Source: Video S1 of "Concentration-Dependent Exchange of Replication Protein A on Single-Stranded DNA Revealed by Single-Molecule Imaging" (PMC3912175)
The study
The authors use TIRF microscopy and nanofabricated DNA curtains to watch purified budding yeast (Saccharomyces cerevisiae) RPA on individual ssDNA molecules in vitro, and test how it behaves with or without other ssDNA-binding proteins in solution. There are no cells.

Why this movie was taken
It introduces the assay. Long ssDNA, made by rolling circle replication of M13 DNA, is tethered by its 5′ ends to a lipid bilayer and lined up at zig-zag chromium barriers (1 µm design; the caption prints "1 µM"). The downstream 3′ ends are stuck nonspecifically to exposed chromium pentagons, so each molecule is held at both ends and can be viewed without buffer flow. The DNA is unlabeled; green is RPA-eGFP. Single wide-field panel, 151 frames, with no clock, scale bar or labels. Frame interval, salt and the edge corresponding to the barriers are not stated for this movie.

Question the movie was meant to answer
What does an RPA-eGFP-bound ssDNA curtain look like, and how do the signal and position of the molecules behave over time?

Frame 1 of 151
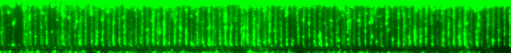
Each line in this curtain is probably one long ssDNA molecule, or a few sharing a barrier notch, coated end to end with RPA-eGFP. The DNA is unlabelled, so the eGFP signal reports where RPA sits. RPA is the eukaryotic ssDNA-binding heterotrimer (Rfa1, Rfa2 and Rfa3 in yeast). In other work, its several OB folds grip roughly 20–30 nucleotides with very high affinity and melt hairpins, which protects ssDNA during replication and repair and keeps it open. Naked ssDNA would tend to collapse on itself, so these long, straight lines fit a filament that RPA has already opened and that is held at both ends.

Loading was finished, or well advanced, before filming began. Nearly every position in the array is occupied, and most lines span the gap between its two edges. The RPA signal is continuous but beaded: brighter patches could be locally compacted ssDNA, overlapping strands or RPA clusters, and spots between lines are probably protein stuck to the surface. The saturated band along one edge probably marks crowded RPA-ssDNA at an anchoring edge, but this frame cannot say which.

The movie can now test whether RPA stays bound and whether the tethered molecules hold position. Any dimming will have to be weighed against eGFP bleaching.

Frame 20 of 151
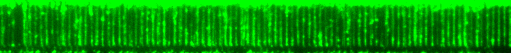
The RPA-ssDNA filaments stay intact and in place over this interval. The same lines persist at the same spacing and still reach both edges of the gap, with no clear case of a molecule snapping back, detaching or losing its coat. This supports the earlier reading that each molecule is held at both ends.

Between the anchors the filaments are not rigid. Bright RPA patches change shape, shift slightly along or beside their line, and fade and return, while the strongest ones keep roughly the same position. Thermal motion of a flexible, somewhat slack polymer moving within the evanescent field probably explains most of this. Local refolding or brief contact between neighbouring strands could add to it, and RPA sliding or exchange cannot be excluded.

Overall RPA-eGFP signal flickers by a few per cent between frames on top of a small early fall, about 3% when neighbouring frames are averaged. The dark strip beyond the non-saturated edge falls too, so illumination, background or mild bleaching is a likelier cause than RPA leaving the ssDNA. A nearly steady signal alone cannot separate lasting binding from balanced exchange, if free RPA-eGFP is present.

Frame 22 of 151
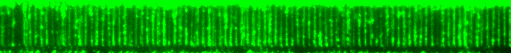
The RPA-ssDNA filaments hold steady over these two frames: the same lines still span the gap at the same spacing, and none is lost, released or stripped of RPA.

What changes is the distribution of RPA-eGFP signal within single filaments. In one, the stretch near the saturated edge dims while RPA farther along stays bright. A close neighbour brightens near that edge for one frame, then partly fades. The last frame is also about 5% brighter across most filaments and in the dark strip beyond them, so part of the change is illumination, focus or background. That cannot be the whole cause, because some stretches dim as others brighten. The reshaping takes only one or two frames, which fits the earlier idea of slack ssDNA moving thermally between its anchors, with segments probably rising out of and dropping back into the evanescent field. Local RPA loss could also dim a stretch, but two frames cannot show whether this one recovers, so it is not evidence of dissociation.

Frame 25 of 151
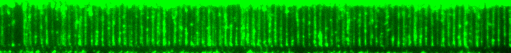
One RPA-ssDNA molecule rearranges at its non-saturated end within these three frame intervals. In the middle of the curtain, a curved tail of RPA-eGFP begins to connect the filament across the dark strip to the surface spots beyond, while the filament itself becomes thinner and dimmer along its length. Probably part of its surface attachment slipped and let slack ssDNA into the strip, or one of two molecules on that line let go. All other lines still span the gap.

Elsewhere the movement is within filaments. Near the saturated edge, two neighbours start with bulky RPA-eGFP patches joined by a bridge of signal. One frame later the bridge is gone and each patch sits on its own line, then both look weaker by the last frame while the lines beneath them persist. The neighbours probably came close enough for slack, RPA-coated segments to touch or blur together, then drifted apart. A lasting link is unlikely, because the bridge vanished in one frame without displacing either line. The whole field also drops about 5% after the first frame, so the weakening does not show RPA dissociation.

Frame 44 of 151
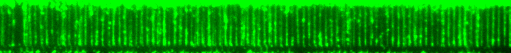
At least one RPA-ssDNA molecule probably breaks or loses its surface hold early in this interval. A short stump of RPA-eGFP springs up from the surface spots beyond the dark strip and stays, and within about a frame the filament in line with it loses a mid-length patch and becomes thinner toward the non-saturated edge. It does not regain its earlier brightness, yet a beaded line still spans the gap, so another molecule, or another part of the same one, probably remains. RPA loss alone would not raise a stump.

The other filaments stay anchored and coated, and the array shows no overall dimming. One filament dims and recovers: its middle stretch brightens, with an RPA-eGFP patch leaning toward a neighbour, fades almost to background for several frames and returns as a fainter, more even line. A spot on the same filament keeps its place throughout, and the next filament stays bright while this one is dimmest, so focus or illumination is not enough. Recovery argues against permanent RPA loss or bleaching there. The slack segment probably swung out of the evanescent field and back, though rebinding of free RPA-eGFP, if present, could also restore signal.

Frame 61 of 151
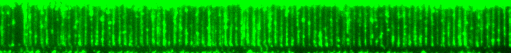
The RPA-ssDNA curtain shows no net change over these 17 frames: the same filaments span the gap, none breaks or recoils, and there is no progressive dimming. RPA-eGFP therefore stays at roughly constant occupancy, by lasting binding or balanced exchange, with little bleaching so far.

Fluctuations within filaments now look tied to particular places along the ssDNA. In one filament, a patch bulging to the side strengthens, fades almost to background, and is back at the same level by the last frame. Its neighbour's patch near the non-saturated edge dims, brightens and dims again, while beads on a nearby filament largely keep their spacing. Patches returning to the same sites fit local compactions or slack loops moving in and out of the evanescent field better than RPA sliding freely over long distances, though short slides would be unresolved.

Several neighbours weaken together in one frame and then partly recover, so a small focus or illumination change may add to the polymer motion favoured earlier.

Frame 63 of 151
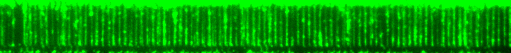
The RPA-ssDNA filaments stay anchored and coated over these two frame intervals; none breaks, recoils or leaves its line. In the middle of the curtain, several neighbours weaken together, and a broad, merged pair resolves into two closely spaced strands with their own RPA-eGFP beads. These are probably two ssDNA molecules sharing or flanking a barrier notch, as suggested at the start, whose slack segments have drifted apart or dimmed enough to be told apart.

About two thirds of the filaments dim, and the array, the dark strip and the surface spots beyond it all fall by about 5%, so a field-wide change in illumination, focus or background accounts for much of the shared weakening. It cannot account for all of it: one filament loses most of a bulky mid-length patch in the last frame, leaving a small spot at about the same height, while a nearby strand keeps its main patches and some lines elsewhere brighten. Local movement of slack ssDNA out of the evanescent field is the likeliest addition. Some RPA loss is possible, but two frames cannot show whether the signal returns.

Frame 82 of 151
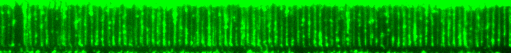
The RPA-ssDNA filaments remain anchored, coated and evenly spaced just past the movie's midpoint, with no break or recoil. The array shows little dimming across this interval and sits about 6% below its opening level. RPA occupancy therefore looks nearly steady, though balanced exchange remains possible. Beyond the non-saturated edge, a surface spot shifts sideways and brightens over a few frames, then stays; it may be a piece of RPA-coated ssDNA settling there, since no neighbouring filament shows a matching loss.

Individual filaments keep the same landmarks while their brightness changes. One filament dims, recovers, dims again and ends bright along much of its length. Its neighbour's patch near the saturated edge changes from elongated to compact to wedge-shaped without shifting along the line. RPA sites fixed along the ssDNA, on segments that tilt, swing and change height in the evanescent field, would explain this better than long-range RPA sliding.

Farther along, another filament's weak mid-length patch grows brighter over the second half of the interval and stays so, at nearly the same place. A local ssDNA compaction, a segment settling closer to the surface, or added RPA-eGFP if free protein is present could each cause this.

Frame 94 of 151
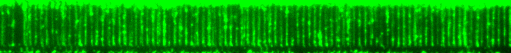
The RPA-ssDNA filaments stay anchored and coated, with the same lines spanning the gap and no sustained array-wide dimming, so RPA occupancy still looks steady two-thirds of the way through.

Within one filament, a weak mid-length RPA-eGFP patch brightens sharply about halfway through the interval, stays bright for several frames, then drops nearly to background, while a patch nearer the saturated edge keeps its place throughout. Because two sites on the same molecule behave differently, the whole strand need not move: a short slack segment between them probably bunched up or dipped deeper into the evanescent field, then relaxed. Local RPA gain and loss could look similar, and recovery after the last drop is not yet visible.

A neighbouring filament loses an elongated patch early and ends with a compact one bulging sideways, a little closer to the saturated edge. Its spot farther along stays fixed, so the filament did not slide as a whole. Reshaping of a loop is likely, though a short RPA shift cannot be excluded.

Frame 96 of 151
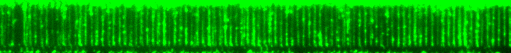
The RPA-ssDNA filaments stay anchored and coated over these two frame intervals; none breaks, recoils or leaves its line. The clearest change is in one filament whose middle was nearly dark: a strong RPA-eGFP patch appears there within one frame and persists in the next, while a patch nearer the saturated edge stays on the same stretch and lengthens. This is probably a slack segment bunching up or dropping deeper into the evanescent field. Binding of RPA-eGFP could look similar if free protein is present, but so abrupt a gain confined to one site makes polymer motion more likely.

Farther along the same line, a weak patch resolves into two side-by-side spots, then becomes one brighter patch. That fits a small loop opening and closing, or two ssDNA molecules sharing a notch. A faint neighbour also regains beads in the last frame, so its dimness was not lasting RPA loss, though several lines and the background brighten together, so focus or illumination may contribute.

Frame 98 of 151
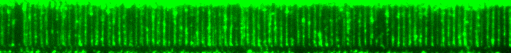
The RPA-ssDNA filaments stay anchored and coated over these two frame intervals, and none breaks, recoils or leaves its line. Several neighbours weaken together right after the brief brightening noted last time, which supports a focus or illumination contribution to that rise. The drop is too fast and too uneven for bleaching to be the main cause.

The filaments also differ. One loses much of its continuous RPA-eGFP signal in a single frame but keeps a compact patch at the same place. The next keeps a strong patch fixed while another, farther along, bulges sideways and looks partly separate from the line by the end. Two strands away, the patches weaken unequally at nearly unchanged positions. RPA-rich sites therefore hold their place along the ssDNA while the segments between them change, probably as slack loops swing sideways and through the evanescent field. Some RPA loss is possible, but two frames cannot show whether the signal returns.

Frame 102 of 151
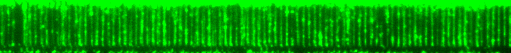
One filament loses about half of its RPA-eGFP signal, along almost its whole length, within the first frame interval, and does not regain it by the end although the array as a whole brightens by nearly a tenth. A thinner line remains in the same place. Bleaching or ordinary RPA exchange would not remove signal so suddenly and evenly from one line, so probably two ssDNA molecules shared it and one broke or released. No recoiling end is seen, so the route is a guess.

The other filaments stay anchored and coated. Neighbours change in opposite directions: one loses most of its two RPA-eGFP patches by the third frame and regains only a faint signal, while the next brightens along a long stretch, then weakens in the last frame. Independent motion of slack ssDNA through the evanescent field remains the likeliest cause. On another filament, a pair of patches near the saturated edge dims, returns as a pair, then merges into one, while a bead farther along keeps its place, probably as the ssDNA between the two sites bunches up. Elsewhere, signal briefly slants between two neighbours, then resolves into separate patches. Contact between loops is plausible; RPA transfer between strands is not demonstrated.

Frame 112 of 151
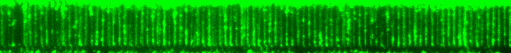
One filament drops suddenly to a thinner line midway through this interval. Within about one frame it loses nearly half of its RPA-eGFP signal along most of its length, keeps only a small bead at mid-length, and stays dim to the end, while its close neighbours are unchanged. As in the similar loss just before, one of two ssDNA molecules on the line has probably broken or released. Soon after, near the middle of the curtain, a spot of signal appears at the non-saturated end of another filament and remains, so surface attachments on that side are probably still rearranging.

The rest of the curtain stays anchored and coated, with no sustained array-wide dimming. One filament starts with three RPA-eGFP patches. The one nearest the saturated edge stays put throughout, the middle one brightens and briefly slants, and the third fades to a diffuse haze, then returns at almost the same place by the seventh interval. All three are strong one interval later, but by the end the two farther ones are faint. Return at the same site again favours slack segments moving through the evanescent field over lasting RPA loss or long-range sliding. Local rebinding remains possible if free RPA-eGFP is present.

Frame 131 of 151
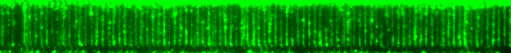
Nearly all RPA-ssDNA filaments stay anchored and coated over these 19 frame intervals. The same lines span the gap, with no break or recoil seen.

One filament separates a stable region from a mobile one. Two RPA-eGFP patches at mid-length keep their positions throughout, while the stretch nearer the saturated edge slants sideways, arches over to the next strand, pulls back into a bulky patch, sends out a short spur, and ends diffuse. Probably a slack RPA-coated loop is swinging between better-constrained sites and briefly touching or overlapping its neighbour. Both lines keep their places afterwards, so a lasting link is unlikely. On a nearby filament, a patch strengthens, fades, returns at nearly the same site and shrinks to a compact spot, which again argues against permanent RPA loss there.

The whole curtain ends dimmer. Nine in ten filaments, the dark strip and the surface spots all drop together, by about 8% from first frame to last, and the last frame is the dimmest so far. A shared fall that includes areas without filaments points to illumination, focus or background, with mild bleaching beneath it, rather than to RPA dissociating from the ssDNA.

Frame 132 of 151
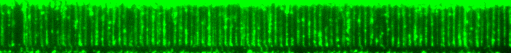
A short tail of RPA-eGFP bends out of one filament's non-saturated end into the dark strip in this single frame interval. Earlier tails of this kind marked a change at that end, so some ssDNA has probably slipped past its surface attachment; the line itself still spans the gap. Across the field, most filaments, the dark strip and the surface spots brighten together by about 7%, a shared rebound in illumination or focus rather than RPA binding.

One filament changes in opposite directions along its own length, which a shared rebound cannot do. Its long RPA-eGFP stretch nearer the saturated edge thins to small beads, while a patch farther along becomes brighter and bulkier. Slack ssDNA probably shifted its height or bunching between the fixed ends. RPA sliding from one stretch to the other is possible, but no signal is seen travelling between them. The neighbouring strand loses much of its mid-length patch and keeps weaker beads farther along. Beside it, a closely spaced pair, probably two molecules, blurs into one slanted patch as one partner dims. One frame cannot show whether the dimmed stretches recover, so this is not evidence of RPA dissociation.

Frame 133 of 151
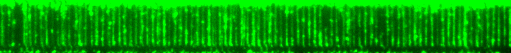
The RPA-ssDNA filaments stay anchored and coated across this frame interval, and none breaks or recoils. The tail that bent into the dark strip from one filament becomes stronger and reaches farther, so the change at that end is not a one-frame flicker. About nine in ten filaments brighten, by roughly 8% overall, and the dark strip and surface spots brighten with them, so most of the general gain is illumination, focus or background, not RPA binding.

On top of that, the gain is uneven. A closely spaced pair brightens most, with beads appearing or strengthening on both partners from near the saturated edge to mid-length. The strand beside it keeps its compact mid-length spot but loses its beads farther along. That mix points again to slack segments of each ssDNA settling into or lifting out of the evanescent field. Local binding of free RPA-eGFP, if any is present, is less likely to brighten long stretches within one frame.

On another filament, the patch nearer the saturated edge swells while the next holds its place, so the segment probably bunched up without the whole molecule sliding. A faint bridge to its neighbour weakens without displacing either line, as expected for brief loop overlap.

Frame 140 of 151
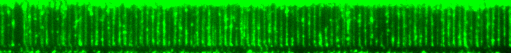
The RPA-ssDNA filaments stay anchored and coated over these seven frame intervals; none breaks or recoils. Most filaments end about 8% dimmer than the brief bright frame at the start, and the dark strip dims equally, so this is mainly the field-wide flicker fading, not RPA loss.

One filament again has a stable site beside a variable one. Its RPA-eGFP patch nearer the saturated edge never leaves its place. The mid-length patch first slants toward a faint neighbour, becomes compact, nearly vanishes, then returns as a small spot at almost the same position. Recovery there argues against permanent RPA loss, and the lean is probably a slack loop swinging sideways.

Two lines over, a filament keeps a fixed bead farther from the saturated edge while its middle bulges sideways, flattens into an even line, then gathers into a bright patch that lengthens by the end. The first filament weakens as this one brightens, so focus or illumination is not enough to explain both. Local bunching of ssDNA is likely; binding of free RPA-eGFP, if present, cannot be excluded.

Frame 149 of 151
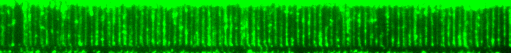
The RPA-ssDNA filaments are still anchored and coated two frames before the end, and none breaks or recoils here. Adjacent molecules show how fixed their RPA-rich sites are. Two neighbours each hold a bright mid-length RPA-eGFP patch at the same place throughout, and one also keeps a bead farther from the saturated edge. Both mid-length patches weaken in one frame and recover in the next or soon after. Late in the interval the whole field dips by about 6%, dark strip included, and then rises again, so such shared dips are mainly illumination or focus, not lasting RPA loss.

The next strand's patch swells briefly and relaxes. Beside it, a bulky patch widens, slants and ends more diffuse without leaving its stretch, probably as a compacted or slack ssDNA segment loosens.

Across the movie, RPA occupancy is therefore nearly stable on most lines: average signal is about a tenth below the start, and the background falls as well. Holding is not perfect, since a few lines suddenly thinned and a few tails appeared beyond the non-saturated edge. Long-lived binding fits, but balanced exchange cannot be excluded if free RPA-eGFP is present.

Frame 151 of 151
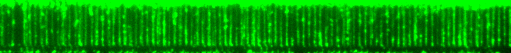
The RPA-ssDNA filaments end the movie still coated and spanning the gap, and none breaks or recoils in these last two frame intervals. In a crowded group of strands, one loses an elongated RPA-eGFP patch within one frame but remains as a faint, continuous line. The bulky patch beside it first becomes compact, then loosens into smaller spots on the same stretch. Two strands away from the fading patch, a mid-length spot swells and shrinks back at the same site, while the filament between them stays bright. Such quick, unmatched changes again fit slack ssDNA bunching, relaxing and moving through the evanescent field, on top of a field-wide drop of about 4% in the last frame. Because the movie stops here, recovery of the lost patch cannot be checked, so local RPA loss remains possible there.

Over the whole movie, RPA-eGFP marks persistent filaments that lose only about a tenth of their mean signal. A few lines thinned abruptly and for good, probably as single ssDNA molecules broke or released, so not every tether held. Without a known time scale or a test with unlabelled competitor, this cannot give RPA's lifetime or distinguish lasting binding from balanced exchange.

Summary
RPA, the yeast ssDNA-binding heterotrimer, coats each unlabelled ssDNA molecule. In other curtain work naked ssDNA coils up and RPA binding lengthens it (PMC10313831), which fits the long, open filaments here. Loading was finished or well advanced by frame 1, and nearly all lines still span the gap at the end.

Most anchors hold, but not all. One filament thins as a curved tail appears across the dark strip beyond the non-saturated edge (frames 24–26), another as a stump springs up there (29–31). Two more lose about half their signal along most of their length in about one frame and never regain it (98–99, 107–108).

Between the anchors, RPA-rich patches brighten, fade, lean and bulge. The change at any point is only weakly correlated from one frame to the next (about 0.3), so much of it is faster than the filming. It is largest at mid-length and smallest beside the non-saturated edge, as expected for slack ssDNA held at its ends. Surface spots of equal brightness flicker less, so noise is not the whole cause. Shared dips and rises of 4–9% that include the background are illumination or focus. Mean signal falls about 9%, partly in the first 25 frames.

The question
An RPA-eGFP curtain looks like a dense row of evenly spaced, parallel, beaded filaments, each probably one ssDNA molecule or a few sharing a notch. The movie answers this clearly. Position is also answered: the array does not drift, and most molecules hold their lines without flow, with a few sudden losses. Signal is answered in part. It stays within about a tenth of its start, and the background falls too, so mild bleaching or illumination change may explain it. The companion Rad51 chase, whose curtain signal falls below half by frame 18 of 301, shows what real RPA displacement looks like.

Steady signal does not prove that the same RPA molecules stay. In the companion two-colour movie, injected RPA-mCherry and RPA-eGFP replace each other on persistent lines. In another study, RPA signal was stable for 10 minutes in protein-free buffer at 150 mM NaCl (PMC10313831). Without knowing the frame interval or whether free RPA was present, this movie cannot give RPA's lifetime.

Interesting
1. Two lines abruptly lose about half their signal (frames 98–99, 107–108). Probably two ssDNA molecules shared a notch and one broke or released, perhaps through light damage. I am sure of the drops, moderately sure of the cause. Test: label the DNA ends, count steps per line, and vary laser power.

2. Tails or a stump appear beyond the non-saturated edge and stay (frames 24–26, 29–31, 131–133). This side probably carries the nonspecific 3′ attachments, which could slip or let go; the companion movies, with molecules hanging from the opposite edge, support that orientation. I am sure of the tails, less sure of the slipping. Test: label the 3′ ends, or attach them specifically and see whether tails vanish.

3. RPA-rich patches return to the same sites (frames 44–61, 102–112) beside mobile stretches, and neighbours briefly bridge (frames 22–23). The patches could mark compacted ssDNA, surface contacts or sequence. Average patch positions show no common spacing over half the gap, which gives no support to a simple M13 repeat, though uneven tension could hide one. Test: change the template, vary salt or flow, and mix molecules carrying RPA in two colours.

